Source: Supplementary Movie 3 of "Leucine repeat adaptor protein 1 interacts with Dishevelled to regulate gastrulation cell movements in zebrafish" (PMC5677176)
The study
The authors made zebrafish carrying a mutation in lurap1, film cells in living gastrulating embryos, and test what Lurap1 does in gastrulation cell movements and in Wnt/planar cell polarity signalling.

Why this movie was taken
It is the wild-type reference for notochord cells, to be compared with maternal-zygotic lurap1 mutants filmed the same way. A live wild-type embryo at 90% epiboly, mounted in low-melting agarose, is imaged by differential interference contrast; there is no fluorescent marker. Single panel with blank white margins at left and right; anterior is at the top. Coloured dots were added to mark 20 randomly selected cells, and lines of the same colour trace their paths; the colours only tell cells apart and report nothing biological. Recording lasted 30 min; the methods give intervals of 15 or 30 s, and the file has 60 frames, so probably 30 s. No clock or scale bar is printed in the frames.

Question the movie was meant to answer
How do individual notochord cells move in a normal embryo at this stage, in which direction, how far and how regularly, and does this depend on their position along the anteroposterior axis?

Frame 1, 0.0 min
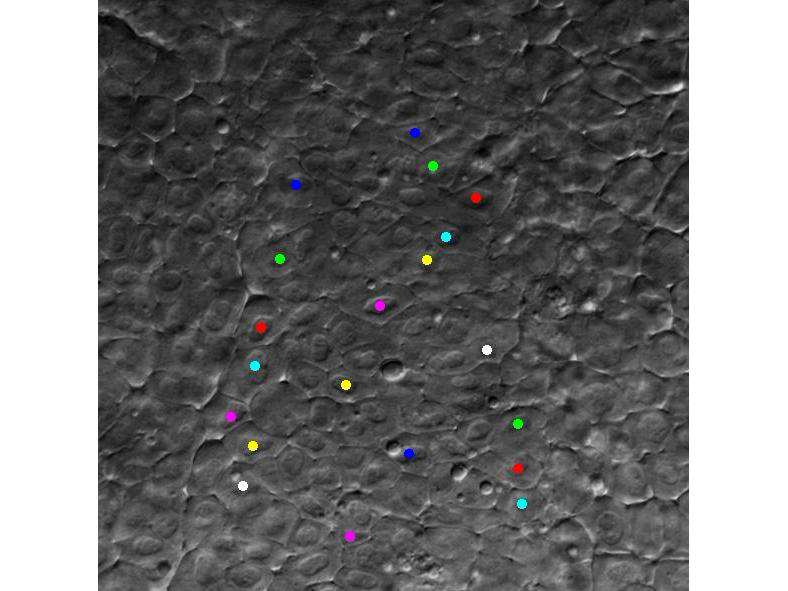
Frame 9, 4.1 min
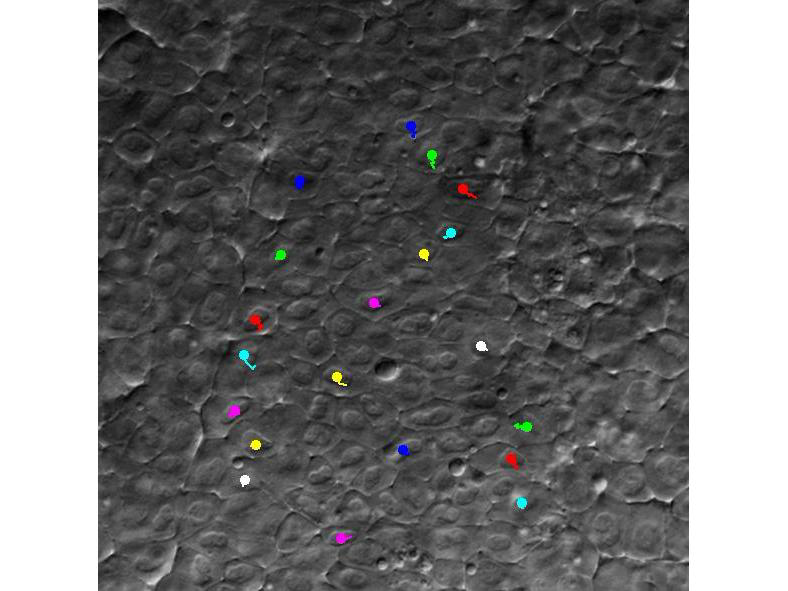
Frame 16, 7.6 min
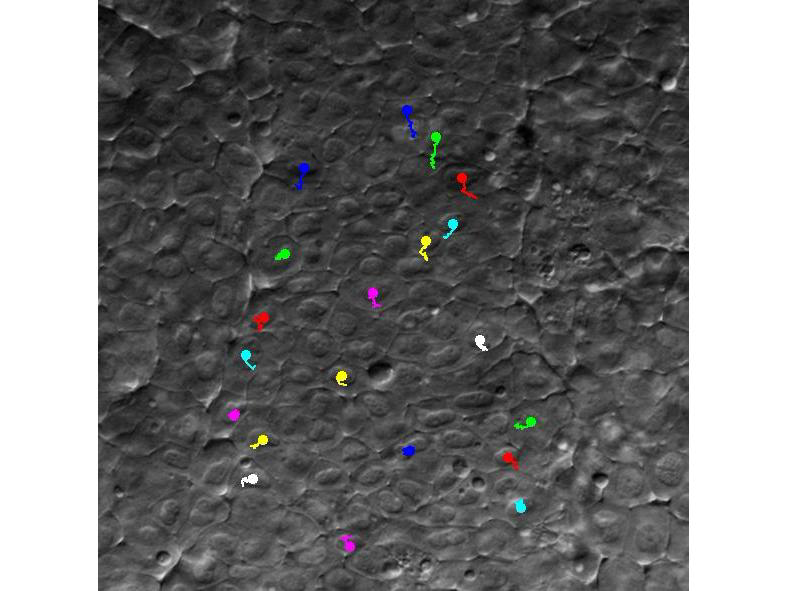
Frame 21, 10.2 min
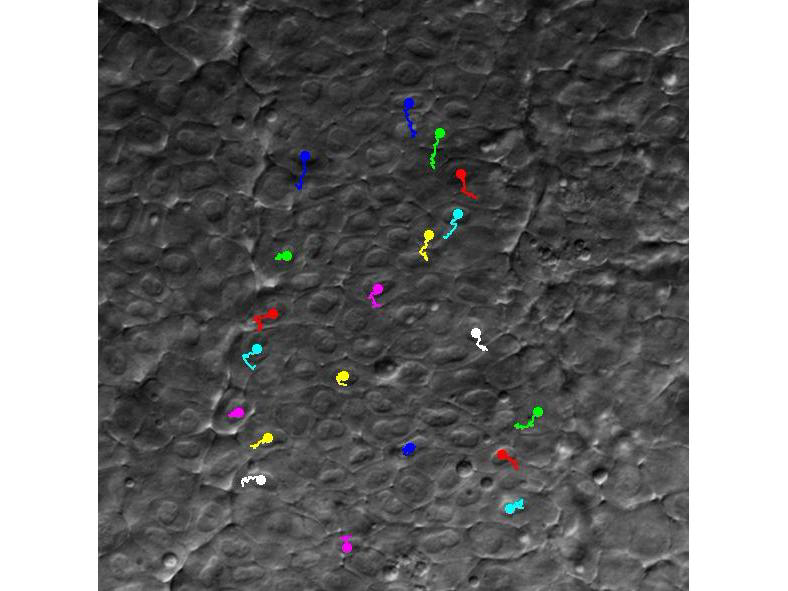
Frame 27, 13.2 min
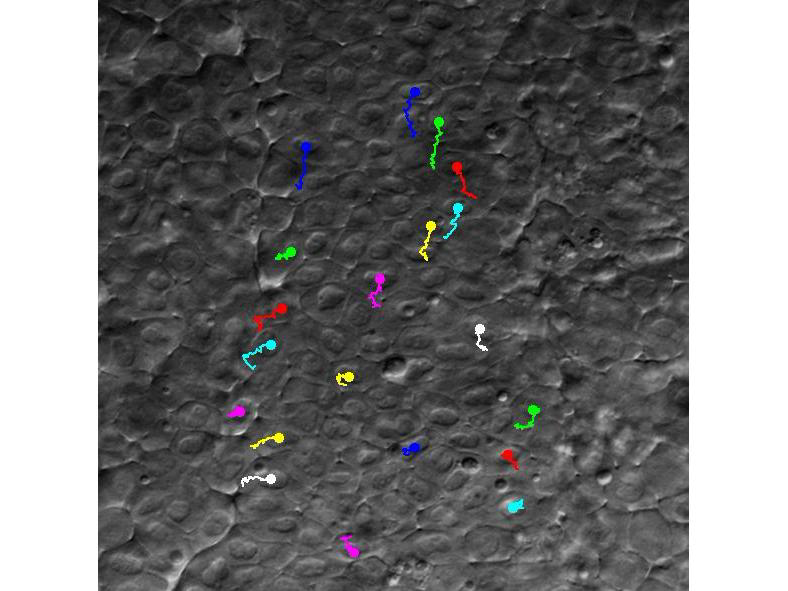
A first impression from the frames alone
The zone of strongest axial stretch appears to move tailward during the 30 minutes, in all three files. Seen in frames, read approximately from the contact-sheet dots. Forward gaps lengthen early and then slow or stop. The gap between the two frontmost first-flank cells grows by about half by 15.8 min and by less than a tenth afterwards. The gap between the marked midline cell with tapered ends and the next midline cell behind grows by nearly 30%, then by under 10%. The gap between the two foremost posterior second-flank cells grows by roughly 10-15%, then hardly at all. Gaps farther back do the reverse. On the first flank, the third-to-fourth cell gap is unchanged until 15.8 min and then grows by about 40%, and the rearmost gap does much the same. The next midline gap grows by about 5%, then about 20%, and a posterior second-flank gap grows more in the second half. Two rear gaps that stretch early are those where the notes record a cell wedging in. The rearmost midline gap stretches in both halves. The notes report nearly steady whole-tissue extension, so a moving local zone could be hidden inside the steady average. Inference: extension may mature from front to back, each level lengthening for a limited time.

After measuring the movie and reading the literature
No clear tailward wave of notochord stretching
In one normal zebrafish embryo, some gaps between marked notochord cells lengthen early at the front and late at the back, but all 17 gaps together show no such trend and dense tracking shows nearly even stretch of about 0.9% per minute, so a strong tailward wave is unlikely, though a weak one cannot be ruled out.

As the notochord of a zebrafish gastrula lengthens, front cells travel forward faster than rear cells. The first reader proposed that the zone of strongest lengthening slides tailward within half an hour. The decisive tests, another wild-type embryo and a longer recording, cannot be run: one wild-type notochord movie exists.

The quoted gaps are as described. The front left-flank gap grows 50% then 4%, the tapered midline cell's gap 27% then 11%, and several rear gaps grow mostly late. But they are a selection. A forward left gap is late, two rear gaps are early, and right anterior gaps go both ways. Over all 17 gaps, position does not predict the change at any of five splits (rho 0.02-0.11). Left flank and midline lean the proposed way; the second flank leans the other. This test is weak: it finds a 5 x10^-3 per min zone in only 19% of simulations.

Cells shift by 6-7 px per half-movie relative to smooth tissue flow, and many gaps are 20-50 px. Neighbouring gaps share a cell and alternate. Uniform stretch with such noise reproduces the early/late spread (P = 0.35). Chance alone offers a front-early and rear-late pair in all three files in 41% of simulations. The seven exact quoted signs are rarer (1.4%), but were chosen after looking.

Dense masked image correlation, agreeing with the dots (r 0.97), is more sensitive. Front stretch goes from 9.1 to 7.8 and rear from 8.2 to 9.2 x10^-3 per min. The tilt is in the proposed direction at five of five splits, excludes zero at two of five in one bootstrap run and one of five in another, and remains or grows when flow bias is corrected. Yet it is absent in the left half, inner levels alone give intervals spanning zero, and strain peaks show no ordered travel. A zone of 5 x10^-3 per min would add 2.2, above the upper limit at all five splits though narrowly at one; a zone of 2 x10^-3 would add 0.85, like the observed 0.5-1.0, so it is not excluded.

Mutant and rescue movies give a similar dense tilt, but the dots there show none or the reverse.

The paper plots only net 30-min movement by position (Figure 2); Supplementary Figure 5 shows lateral cells. The nearest opened work maps whole-embryo strain more coarsely.

Seen: gap changes and near-uniform stretch in one embryo. Untested: any maturation mechanism. A strong moving zone is unlikely; a weak one is about 15% likely.

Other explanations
1. Strong moving zone (5 x10^-3/min or more): about 4%. Against: dense test with injection.
2. Weak rearward shift (about 2 x10^-3/min on 9): about 15%. For: full-range tilt in sign and size. Against: absent in left half, inner-level intervals span zero, dot-only tilt +1.9 to +3.2 with intervals spanning zero. A steady profile alone gives 0.1-0.2 of it.
3. Whole-tissue time change: strain is lower in the first 7.5 min at most levels. Seen; cause untested (settling or mounting possible). It could make gaps look late without a zone.
4. Optics: front material nears the frame edge, and embryo curvature or layer mixing may lower measured stretch. Flow and dots disagree in mutant and rescue late at y 180-350 (-4.3, -4.8 px). Not separately tested in wild type.
5. Marker jitter alone (1.2 px): too small.

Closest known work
Nearest opened: PMC8481280, whole-embryo zebrafish strain maps with dorsal midline kymographs of anteroposterior strain, 7.5-11.5 hpf. Same: axial strain by position and time at this stage. Differs: multi-cell domains, strain integrated over 30 min, not notochord-specific; passages read describe broad dorsal expansion, not a tailward zone; the kymograph image itself was not viewed. Left as new here: only a within-30-min notochord measurement in one embryo, which is essentially negative.
PMC5882663 (opened in passages): axial mesoderm intercalation and notochord boundary; passages read report no moving strain zone.
PMC7250581, PMC7609436, PMC8327291: abstracts only. Anterior-to-posterior progression of intercalation in frog is recalled from memory, not retrieved (searches 27, 31), so it is a lead only.

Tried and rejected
Five split times, each file alone, all 17 gaps; gap-size weighting, power and cherry-pick simulations. Dot-only front/rear interaction in wild type +1.1 to +3.8, intervals spanning zero, and quadratic fits. Core and wide bands. Inner levels, fixed bands, steady-flow nulls. Left and right halves. Bias correction of flow by dots, which kept or raised the positive tilt. Unpaired column bootstrap excluded zero at 3 of 5 splits; replaced because windows overlap. Dense flow runs 11 and 13 returned no output and were rewritten. Dense tilt in mutant and rescue is not used, because dots disagree. Not possible here: another wild-type embryo, a longer recording, or single-nucleus tracking of all cells.

